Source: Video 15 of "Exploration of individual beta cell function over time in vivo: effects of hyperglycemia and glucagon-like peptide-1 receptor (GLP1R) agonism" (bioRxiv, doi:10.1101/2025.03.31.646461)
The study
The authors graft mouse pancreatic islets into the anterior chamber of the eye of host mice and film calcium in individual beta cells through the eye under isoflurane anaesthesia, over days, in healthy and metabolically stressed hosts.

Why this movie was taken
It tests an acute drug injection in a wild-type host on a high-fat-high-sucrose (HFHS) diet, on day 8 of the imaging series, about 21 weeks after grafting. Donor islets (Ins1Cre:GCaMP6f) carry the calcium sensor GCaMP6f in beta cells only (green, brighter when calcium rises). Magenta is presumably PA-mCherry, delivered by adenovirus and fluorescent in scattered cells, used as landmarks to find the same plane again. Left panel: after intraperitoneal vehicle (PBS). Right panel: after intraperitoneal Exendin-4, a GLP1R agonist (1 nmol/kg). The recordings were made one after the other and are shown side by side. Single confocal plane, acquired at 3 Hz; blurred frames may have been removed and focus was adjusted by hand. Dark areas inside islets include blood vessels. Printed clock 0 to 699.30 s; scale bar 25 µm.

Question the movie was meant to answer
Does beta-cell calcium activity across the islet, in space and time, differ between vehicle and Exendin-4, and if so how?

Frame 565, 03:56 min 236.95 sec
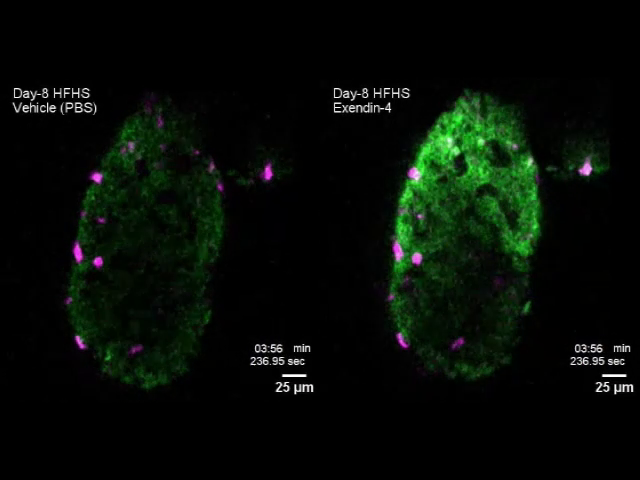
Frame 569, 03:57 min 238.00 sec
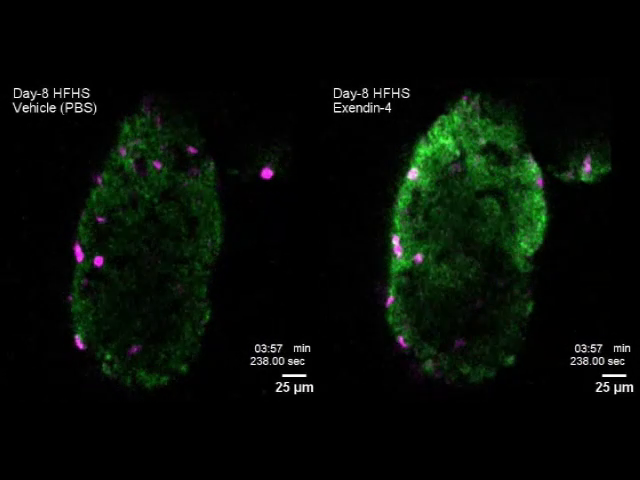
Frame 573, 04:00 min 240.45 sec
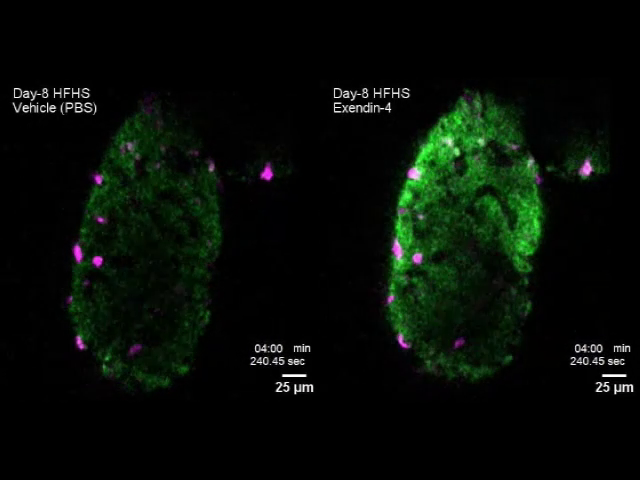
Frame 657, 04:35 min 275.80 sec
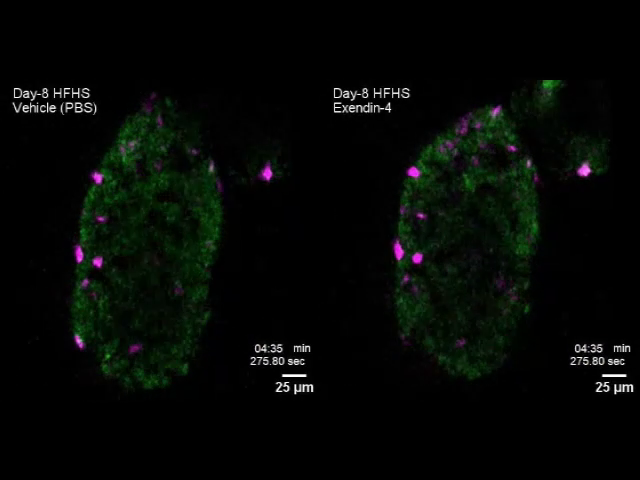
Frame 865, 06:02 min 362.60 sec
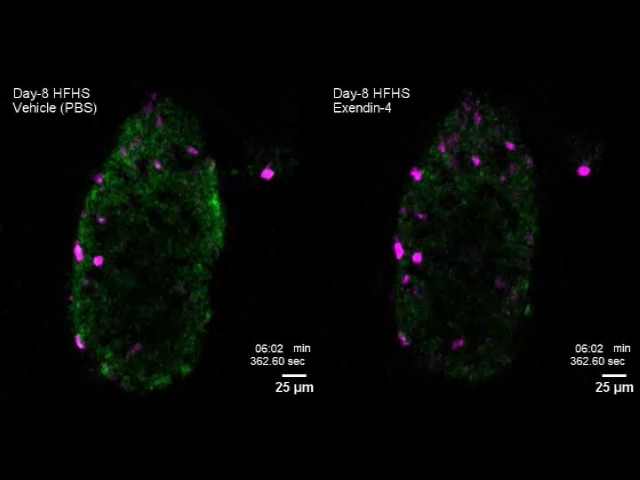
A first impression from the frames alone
The same border repeatedly separates an active upper half from a quieter lower half. Seen in frames: with the paired landmarks in place, the upper half is active above a quieter lower half at 237-240 s, 259 s, 294 s and 699 s, ending near the same level each time. At 619, 659 and 695 s activity occupies both sides, so the border can be crossed. Established: connexin-36 coupling normally carries depolarisation across a mouse islet in seconds. Inference: the halves are semi-autonomous territories joined by few or weak junctions, or differ in excitability. Earlier notes found a similar stopping level in an undrugged day-0 recording, which suggests a lasting feature of the islet, not a drug effect. Exendin-4 may only change how often the border is crossed.

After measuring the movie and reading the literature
Calcium sometimes stops at one islet notch
In one grafted mouse islet, calcium activity sometimes splits near a notch on the right side, and the same weak link is clear in one earlier undrugged recording, but it is not the islet's only weak place and its cause is untested.

First, what is missing: one islet, no working control from another islet, no depth matching, single-cell traces or dye coupling. The cause is therefore untested.

After Exendin-4 the upper half of this islet sometimes stays high in calcium while the lower half goes quiet. Of the four times the first reader named, three give a clean border, at rows 152.1, 152.9 and 152.1, but these come from two upper-half plateaus; the fourth fades gradually. The splits last over intact frames with landmark cells in place. Three later pulses occupy both halves. When the lower half was the brighter one, the fitted border was 24 µm lower, which speaks against one fixed line.

The lower side can also act without the upper. From about 340 to 445 s activity is mainly in its right part. Upper-only and lower-only states take 9% and 11% of the recording, both halves 58%.

The right side carries most of the effect. At matched distance, correlation falls to about 0.5 on the right rim near a notch in the outline, while the left rim stays near 0.9. In some splits the left stops as well.

In other sessions, the drop is clear on day 7 without drug: 0.17-0.34 on the right rim against 0.84 or more on the left, with frames in which the right upper lobe lights alone and ends at the notch. On day 0 the right rim is only mildly and broadly weaker, with no sharp minimum at the border. Day 1 is too quiet and the vehicle panel too weak. Event matching points the same way on day 7 but its window is too loose to decide. A scan around the rim finds the lower pole as weak or weaker in every session, so the notch is not the only weak place.

The best reading is an incomplete seam, natural or from fusion in the eye, with few contacts across it (45%). Regional differences in excitability or blood supply are nearly as likely (35%), and the movie cannot separate them.

The source paper, the nearest I opened, reports incomplete waves in HFHS islets and plots lower connectivity towards the bottom of this one, but my searches found no border in its text. Its Exendin-4 map is almost uniformly red and hides the split. Local waves and groups of correlated cells are known from slices. What is left as new is a recurring stop near a notch in one islet: a caution that graft shape may add to 'abortive' waves.

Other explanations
(a) Regions differ in excitability, perfusion or drug delivery with normal coupling, 35%. For: the lower half switches off while the upper stays high; the left side can stop too; low correlation also at the lower pole; border at row 176 in the lower-half episode. Against: fitted width is about 7 px in two of three clean fits (13 in the third), and each region is active without the other. Not separable here.
(b) Scan tearing, breathing or focus shift, and dim lower-right tissue, 12%. For: plane jitter, a border nearly along the scan lines, dim lower right rim. Against: splits persist over intact frames; left and right differ along the same rows; split-half reliability on the right rim is at least 0.95 on days 0, 7 and 8+Ex-4, though neighbouring pixels share compression and stray light. Depth was not matched.
(c) A vessel or septum at the border: untested; would be a cause of the seam.
(d) Drug effect: day 7 shows the weak link without Exendin-4; whether the drug changes how often the border is crossed is untested, since vehicle activity is too small.

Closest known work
Nearest paper opened: the source, 10.1101/2025.03.31.646461 (PMC11996457): same islet and incomplete HFHS waves. Left as new: a recurring stop near a notch, in one islet.
PMC3585390 (opened, passages): in mouse slices in high glucose, nearby cells correlate better, in groups. No fixed border, not in vivo.
PMC5743929 (opened, passages): local to global waves; its abstract favours heterogeneous coupling. No fixed stopping line.
PMC11820133 (search opening only): most synchronised cells are regionally stable between oscillations.
PMC11177084 (search opening only): in vivo islet imaging in the eye, beta-cell connectivity.
PMC4297961, Markovič 2015 (reference only, not opened): by title, segregated to integrated modules with glucose.

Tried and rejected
Event matching (window ±4 stored samples, about 5-6 s) is too loose to decide. Day 7: left upper to lower 31/31, lower to upper 31/36; right upper to lower 14/30, lower to upper 13/17; right upper to left upper 21/30; lower right to lower left 16/17. From event number alone, chance would match roughly 60-75% against the busy regions and about a third against lower right, so 31/31 against 14/30 partly reflects event number. Exendin-4: right 3/8 and 3/13, left 3/6 and 3/9. Vehicle: right 4/14, left 5/13. Day 0: left 8/11 and 8/13; lower-right events zero at my threshold, discarded.
Rim scan: the notch is among the four lowest sites on day 8+Ex-4 (0.52; lower pole 0.24) and day 7 (0.21; lower pole -0.22), but on day 0 and vehicle it is not.
Vehicle right rim is low at and well below the border (0.09 at 0, -0.16 at +32, -0.09 at +48 µm) and the left rim is erratic.
Whole-width profiles on days 0, 1 and 7 gave no clear dip at the border. Day 1 has almost no activity. Gck scan NaN. Cross-session positions were set by eye from a few landmarks, to perhaps 10 µm. Searches on fused islets and on Exendin-4 with connexin-36 found nothing relevant.

